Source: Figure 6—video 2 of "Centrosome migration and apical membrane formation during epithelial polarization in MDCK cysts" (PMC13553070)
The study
The authors use MDCK cells (dog kidney epithelial line) to ask how centrosome position, apical membrane proteins and polarity regulators relate to each other as a single cell divides and becomes a polarized pair. They compare different culture conditions, including cells embedded in Matrigel and cells in suspension.

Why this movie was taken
It is the suspension condition, without extracellular matrix. According to the text, cells were arrested in early mitosis with nocodazole, released, and placed in low-attachment microwells 60 µm in diameter. Left panel: bright-field. Right panel: 3D view of the fluorescence inside a bounding box. Magenta: PACT-mKO1, centrosome marker. Green: EGFP-Gp135, apical membrane protein (podocalyxin). Cyan: SiR-DNA, DNA/nuclei. Spinning-disk confocal; the printed clock is hours:minutes, with 0:00 at the first frame of anaphase onset, and runs from -00:30 to 01:05. Scale bars 10 µm, drawn separately for each panel.

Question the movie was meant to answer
In a cell dividing in suspension, where are the centrosomes and Gp135 over time, and how do their positions relate to each other and to the two daughter cells?

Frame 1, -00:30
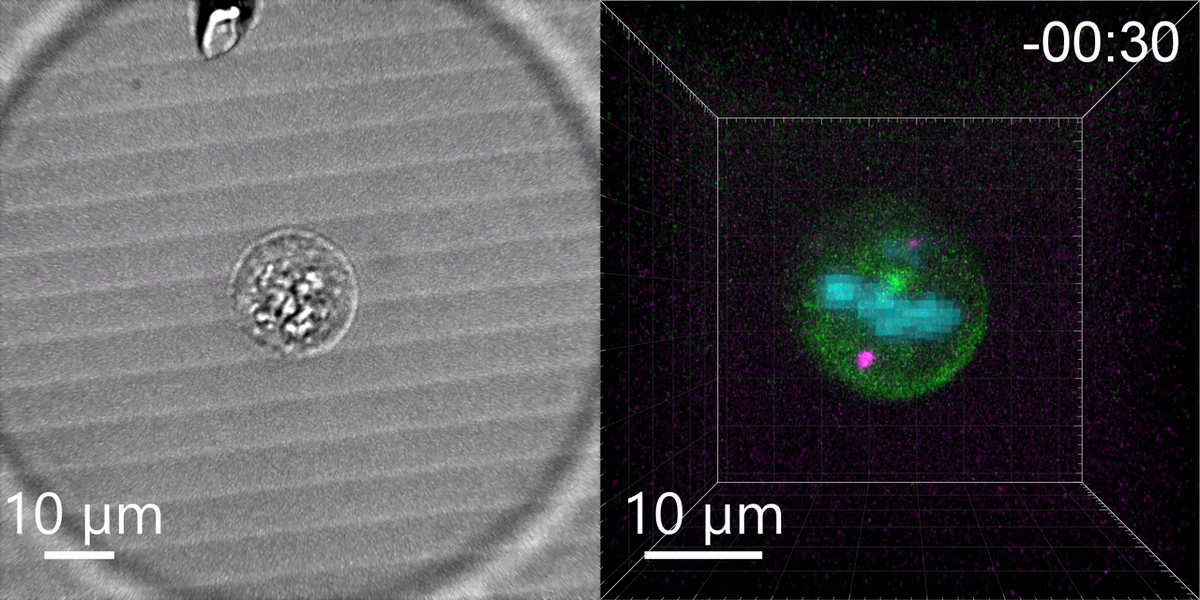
An MDCK cell is dividing alone, with neither matrix nor neighbours to tell it which side should become apical. In epithelia, podocalyxin (Gp135) marks the free, lumen-facing membrane, and its negatively charged, sugar-rich extracellular domain helps keep apposed membranes apart. The centrosomes nucleate microtubules, forming the spindle poles in mitosis and often lying beneath the apical surface in interphase. Filming both markers through division tests whether they become aligned in the two daughters without external cues.

Thirty minutes before anaphase, the cell is rounded and appears to be in late prometaphase, rebuilding its spindle after nocodazole release. Most chromosomes form an irregular band between two PACT-labelled centrosomes, so a bipolar axis is already in place. A faint patch of DNA beside the dimmer centrosome probably represents chromosomes not yet congressed, which would keep the spindle checkpoint active and delay anaphase. That centrosome may look weaker because it carries less of the marker or because it lies deeper; one view cannot tell which.

Gp135 covers much of the cell periphery, with a stronger arc on the side of the brighter centrosome but offset from it. This suggests some surface asymmetry before division, though not a tight apical cap. A separate Gp135 focus near the chromosomes could be an endosomal pool, or surface protein overlapping in the 3D projection.

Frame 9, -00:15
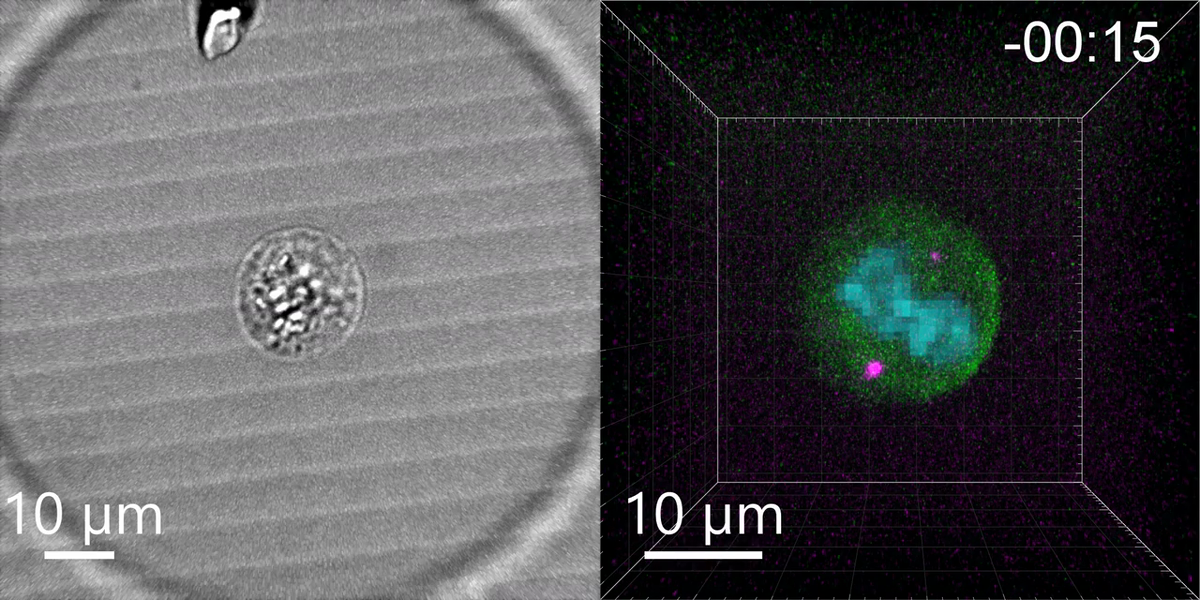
The cell has probably progressed toward metaphase, gathering its chromosomes between the spindle poles. The DNA patch beside the dimmer centrosome is gone, which fits late congression, although rotation could now hide it in projection. The chromosomes form one broad, uneven band, roughly perpendicular to the line between the centrosomes, perhaps a plate seen obliquely. They have not separated, and the clock places anaphase 15 minutes ahead, so the checkpoint is probably still unsatisfied or only just being satisfied.

The centrosomes remain about 11 µm apart in projection, so the spindle has kept its length while tilting slightly. The stronger Gp135 arc now flanks one end of the chromosome band instead of lying on the brighter centrosome's side, and caps neither pole. This weakens any idea of fixed centrosome–Gp135 pairing before division. Either Gp135 redistributed at the surface or this unanchored cell turned in three dimensions. The internal Gp135 focus is no longer distinct, having perhaps dispersed or moved out of view.

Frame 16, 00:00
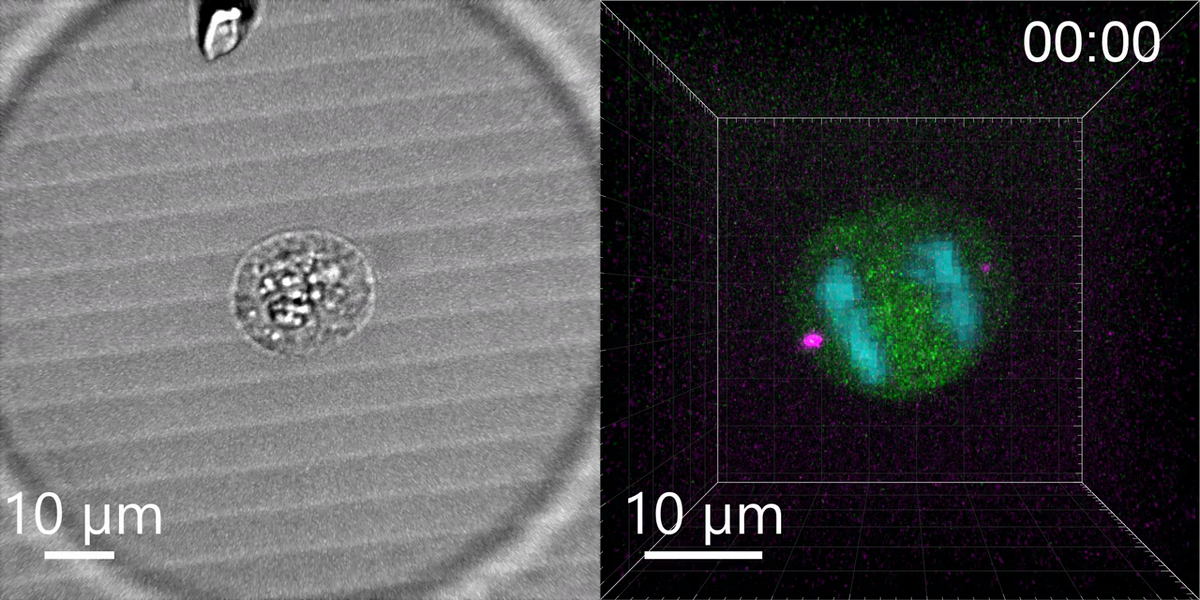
The cell has passed the spindle checkpoint and is segregating its chromosomes. The single DNA band has become two nearly parallel plates about 9 µm apart, each with a centrosome on its outer side. In other cells, APC/C triggers securin destruction, freeing separase to cut cohesin. A gap this wide suggests that separation began some minutes before this frame.

The centrosomes have moved from about 11 to 16 µm apart in projection, and the cell has lengthened along their axis. This fits spindle elongation (anaphase B), though tilt of the spindle may contribute. The axis has also turned by roughly 40° in projection, as an unanchored cell can. No cleavage furrow is evident yet.

Gp135 is now strongest between the separating plates and weak around both centrosomes; the earlier peripheral arc is no longer distinct. Gp135 and centrosomes therefore occupy different regions at this stage. The central signal could be vesicles in the spindle midzone or equatorial surface membrane seen face-on; the projection cannot distinguish them.

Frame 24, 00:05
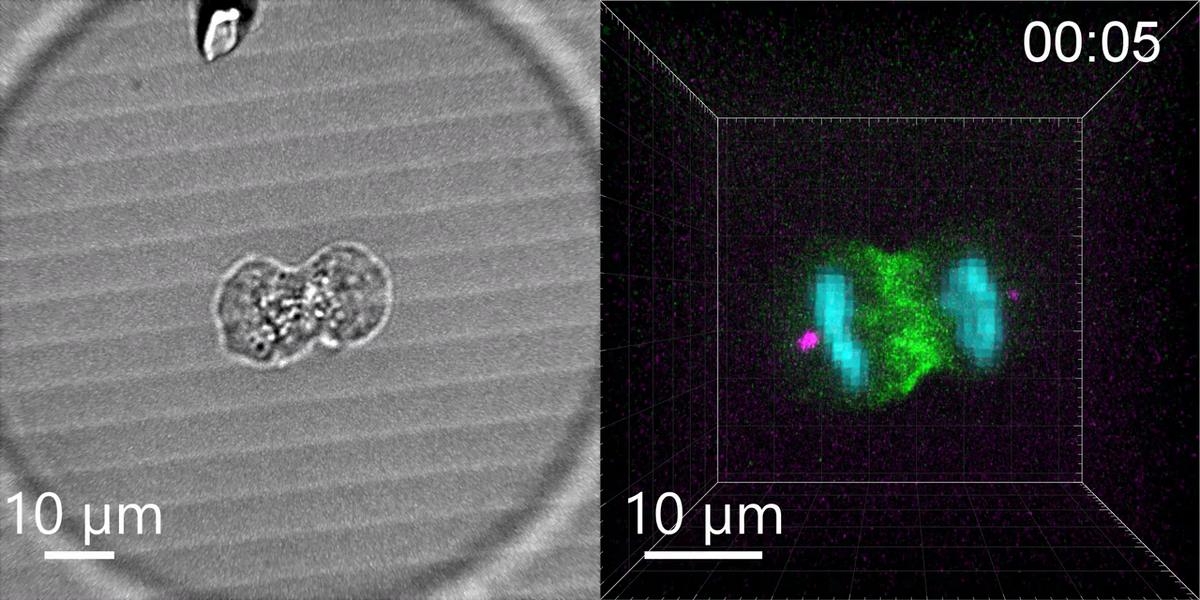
The cell has begun cytokinesis, pinching in between the two chromosome sets from both visible sides. The waist is now about 11 µm across, from a cell roughly 18 µm wide five minutes earlier. In animal cells, the anaphase spindle activates RhoA at the equator, where an actomyosin ring contracts. The plates have moved from about 8.5 to 11.5 µm apart and the centrosomes from 16 to about 18 µm. Because the plates gained about 3 µm and the poles only about 2, spindle elongation can explain part of the separation; the rest fits chromosomes being drawn toward their poles (anaphase A), most clearly on the side of the brighter centrosome, though a change of tilt could contribute.

Gp135 has become more concentrated in the equatorial zone, while both poles remain weak. Its signal now follows the indented edges, including a sharp line along one side, favouring furrow-surface membrane over a purely midzone vesicle pool, although vesicles may contribute. Gp135 linked to cortical actin could be swept in by equatorward flow; membrane folding could also strengthen the signal. Each centrosome remains on the outer side of its chromosomes, so centrosomes and Gp135 still lie apart.

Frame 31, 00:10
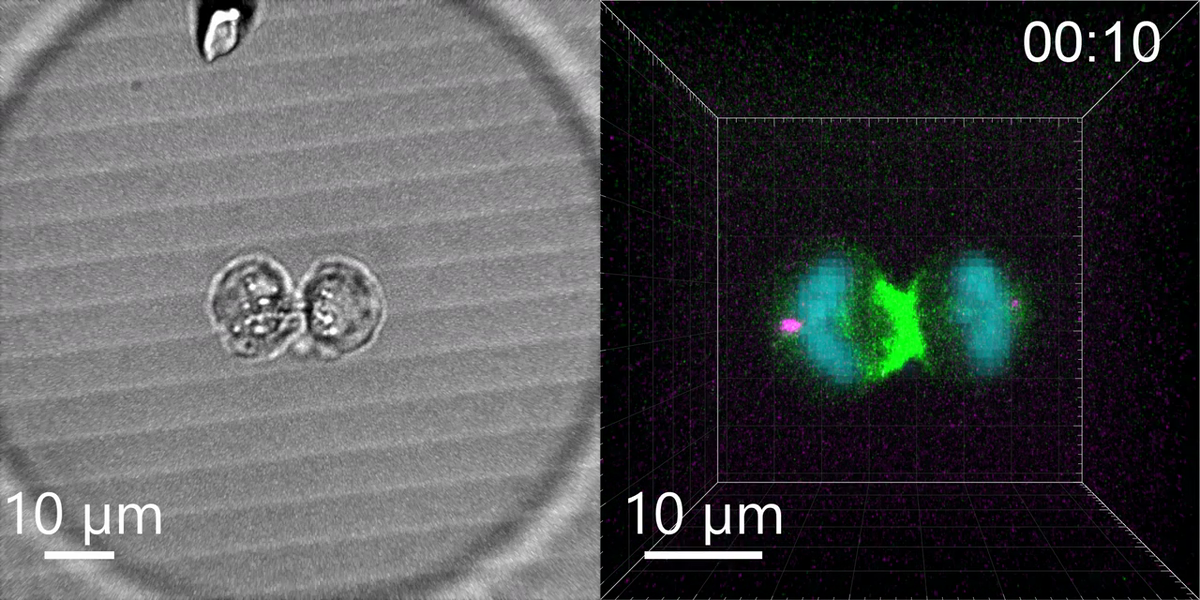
The cell has nearly divided: its contractile ring has drawn the waist from about 11 to about 6 µm, and the daughters have rounded up while still joined. The centrosomes have moved from about 18 to 19.5 µm apart and the DNA masses from about 11.5 to 13.5 µm, so both separate by nearly the same amount and the spindle is still elongating, at about 0.3 µm per minute, while constriction dominates the shape change. The DNA has become broader and dimmer, as expected if chromosomes are decondensing in telophase, though tilt could also broaden it.

Gp135 has condensed from a diffuse equatorial zone into an intense, hourglass-shaped patch, with tips running onto both daughters along the furrow. This further supports furrow membrane as its main site. The shrinking waist would compact surface Gp135, and vesicle delivery probably adds more; in MDCK cysts, Rab35 tethers podocalyxin-bearing vesicles at the cleavage site (PMC4822036). Fainter Gp135 between the furrow and one DNA mass could be such vesicles. Both centrosomes remain at the outer poles, so the main Gp135 pool builds up far from either. A weak Gp135 halo has also begun to appear round each centrosome, probably endosomes gathering on microtubules that are re-forming there.

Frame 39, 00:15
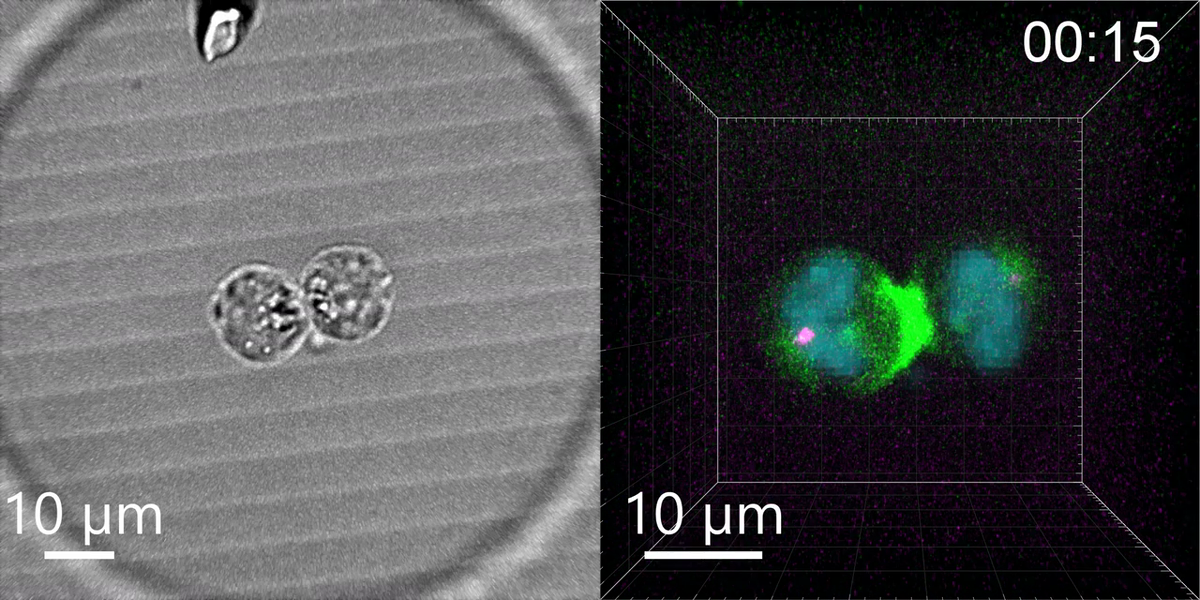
The daughters are finishing ingression and beginning to reorganise internally. They are now nearly spherical, joined at a narrow contact, though bright-field cannot show whether abscission has occurred. The DNA masses are dimmer, and the one beside the brighter centrosome is also clearly rounder, supporting telophase decondensation and probably nuclear re-formation. That mass is still hollowed on the side facing the contact.

Most Gp135 stays between the sisters, but its hourglass has become a lopsided crescent lining mainly one daughter's inner face, the daughter with the brighter centrosome. Unequal inheritance of furrow membrane is possible, but so is a tilted view of a shared interface.

Fainter Gp135 persists around both centrosomes and has grown around the dimmer one, so their separation from Gp135 is no longer complete. This is probably endosomes gathering on re-forming microtubule arrays, though outer surface membrane could contribute. The centrosomes remain about 18.5 µm apart. The brighter one now overlaps its DNA instead of lying outside it: either it has begun moving around the nucleus, or the pair, whose axis has visibly turned, has rolled in depth.

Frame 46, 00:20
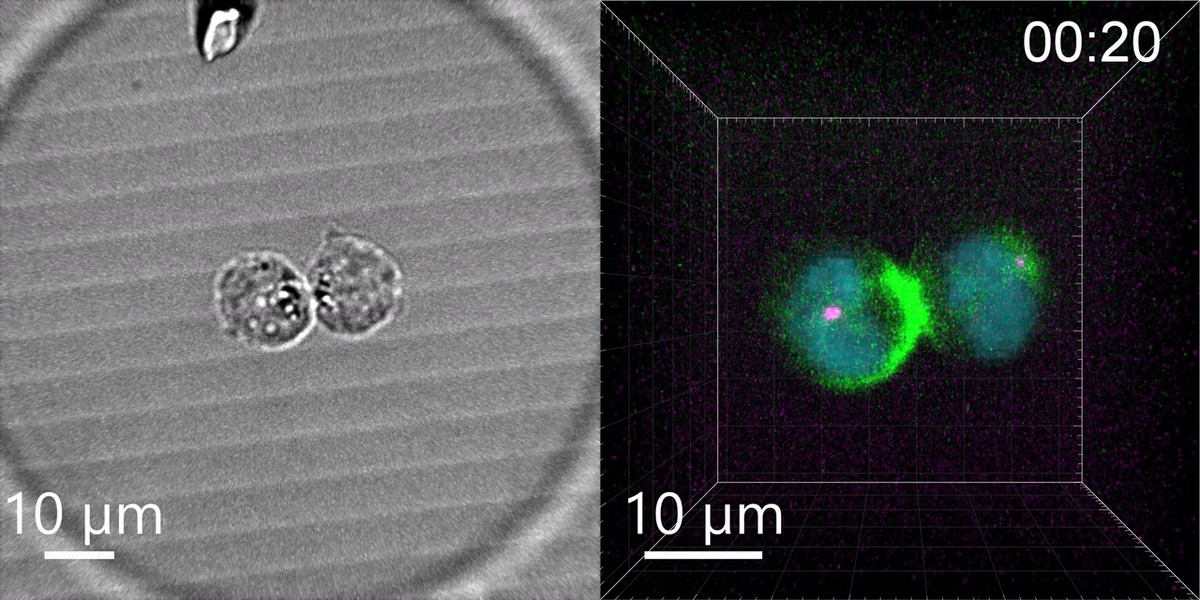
The sister cells are leaving telophase and starting to differ in layout. Both DNA masses are rounder and more even, supporting nuclear re-formation. The brighter centrosome has shifted about 3 µm in projection, from the outer part of its DNA to over its middle, while its sister stays at the outer pole. Their separation has fallen from about 18.5 to 16.5 µm. The pair has turned little, and the hollow side of that nucleus and a cluster of bright-field granules still face the contact, so rolling of the pair or of that daughter alone explains the shift less well. The centrosome is probably moving around its nucleus toward the sister contact.

The Gp135 crescent has thinned and extended along the same daughter's cortex beyond the contact, consistent with surface membrane spreading after ingression. It follows that cell's curvature, favouring unequal Gp135 distribution over a tilted shared interface. The fainter internal Gp135 has travelled with the moving centrosome and now forms a loose cloud over the nucleus, while the other daughter's cloud at its polar centrosome has strengthened. This favours a pool of endosomes held at the centrosome over outer surface membrane. Most Gp135 thus reached the contact before either centrosome.

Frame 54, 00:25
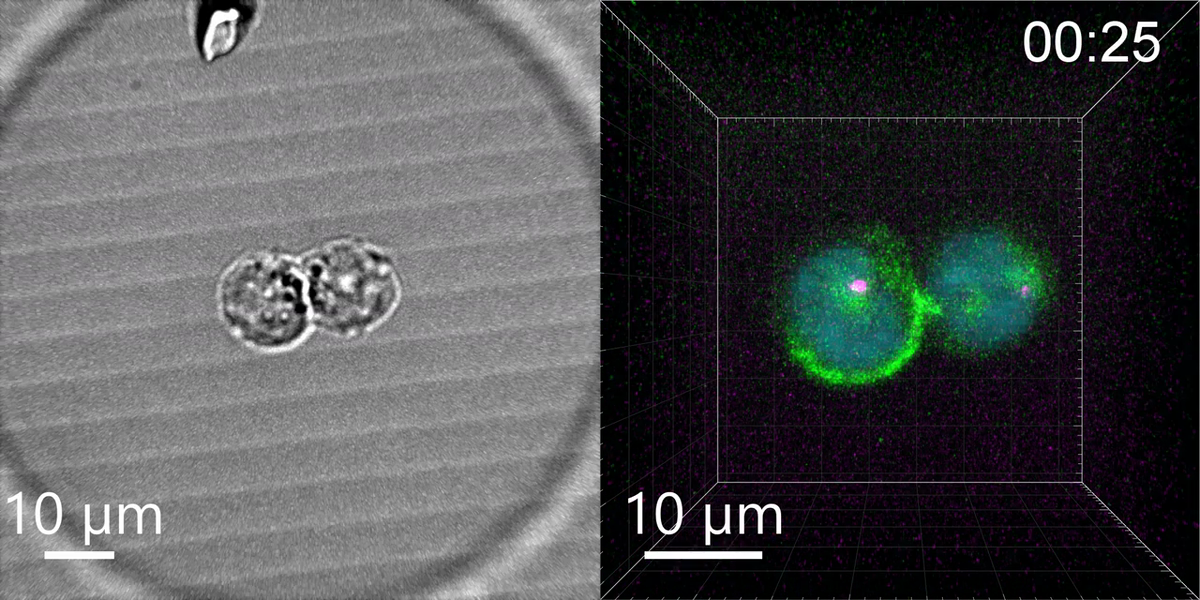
The sisters are drawing together while Gp135 spreads away from their contact. Their bright-field outlines now meet along a broader, flatter junction, suggesting that cell-cell adhesion, probably through E-cadherin, is replacing the narrow post-cytokinetic link. The thick Gp135 crescent has thinned at the contact and now runs as a narrow cortical band around much of that daughter's free surface. This supports surface membrane spreading outward from the furrow, as might precede the outward-facing apical polarity known in suspended MDCK clusters. A small Gp135 projection persists between the sisters, perhaps at the bridge or midbody.

The brighter centrosome has moved another 3 µm or so, now closer to the contact, while its sister remains on its daughter's outer side; their separation has fallen from about 16.5 to 14 µm. The centrosome and the Gp135 band shifted in the same rotational sense, as if that daughter had turned. However, its nuclear hollow has not turned with them and the granules remain at the contact, so migration around the nucleus is the better reading; a turn of cortex and centrosome past the nucleus cannot be excluded. Gp135 around this centrosome has increased, probably a growing recycling pool that could be receiving membrane taken up from the cortex.

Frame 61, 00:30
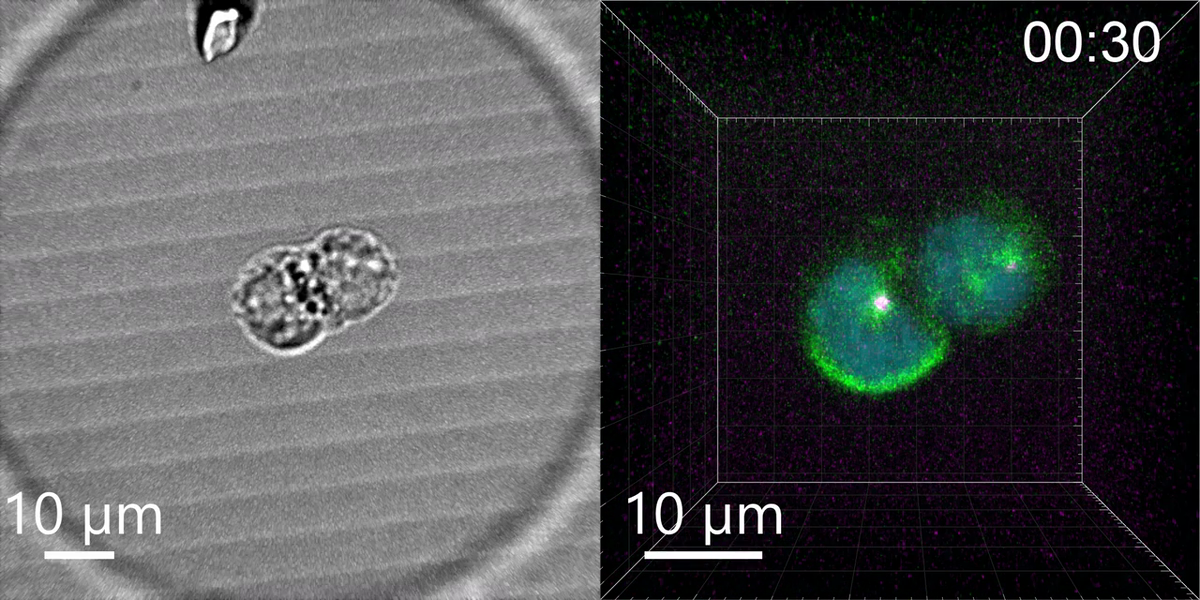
The sisters are clearing Gp135 from their contact while pressing closer together. The junction in bright-field is broader and less sharply divided, consistent with growing adhesion. The Gp135 projection between the sisters is gone, and the band in the Gp135-rich daughter has lost its contact end and now lines mainly the free cortex, stopping at the contact's edge. The pair turned about 20° one way while the band's centre shifted about 40° the other way round that daughter, and the nuclear hollow still faces the sister. Surface flow, local endocytosis or exclusion by the new junction therefore explain the clearing better than rotation of the whole daughter.

This daughter's centrosome now lies in that hollow on the contact-facing side of its nucleus, broadly opposite the Gp135 band. Its sister remains nearer the outer side, and their separation has fallen from about 14 to 11.5 µm. Centrosome and surface Gp135 are therefore not aligned here. A compact Gp135 focus has sharpened at the inward centrosome as the contact cleared, probably a pericentriolar recycling pool. The other daughter has a smaller, less sharp Gp135 focus beside its centrosome and another patch over the nucleus.

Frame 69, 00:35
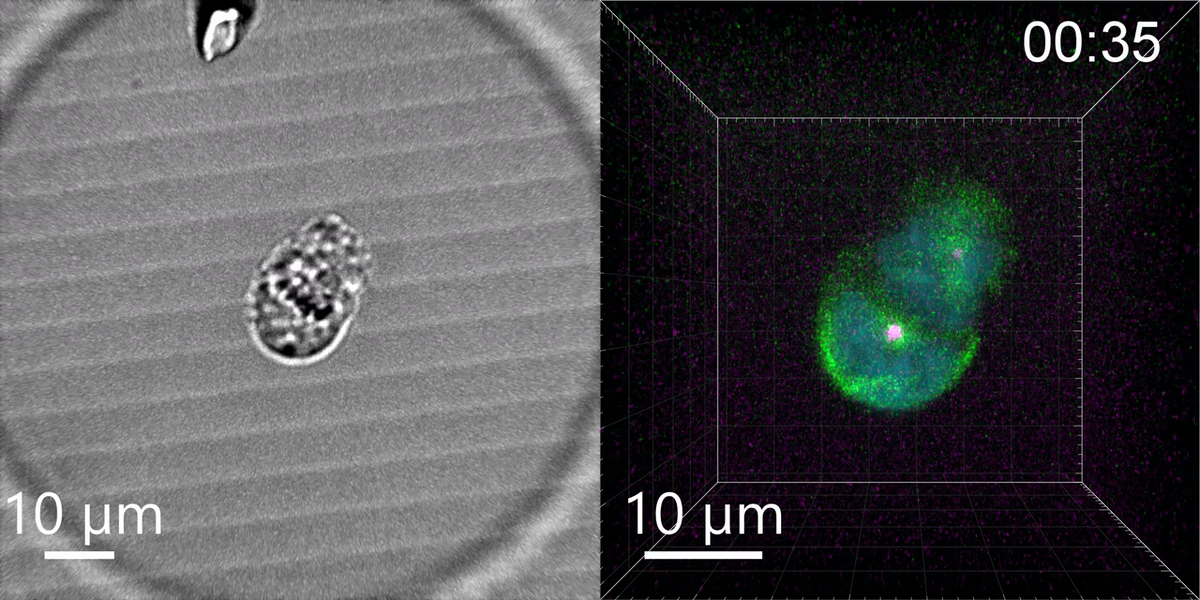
The sisters are compacting into a tighter pair, with Gp135 spread over more of one daughter's free surface. The notch between them in bright-field has nearly smoothed out, as expected if adhesion and cortical tension enlarge the contact. The pair has also turned about 35° in projection and probably tilted, since the daughters now overlap more; tilt could account for part of this shortening.

In the Gp135-rich daughter, the band reaches up both flanks to the edges of the contact but is thinner and fainter at the outer end. An oblique streak there suggests membrane seen partly face-on. The contact itself has little Gp135, supporting outward-facing polarity.

This daughter's centrosome sits in a deeper nuclear indentation facing its sister, still opposite the Gp135-covered cortex. The Gp135 focus around it is about as strong as five minutes earlier, so the pericentriolar pool has held while the contact stayed clear. The other centrosome now overlies the middle of its nucleus, and their separation falls from about 11.5 to 8.5 µm, through inward migration, tilt or both. In that daughter the Gp135 focus has loosened into a diffuse streak through the centrosome, and the rest lies mostly outward.

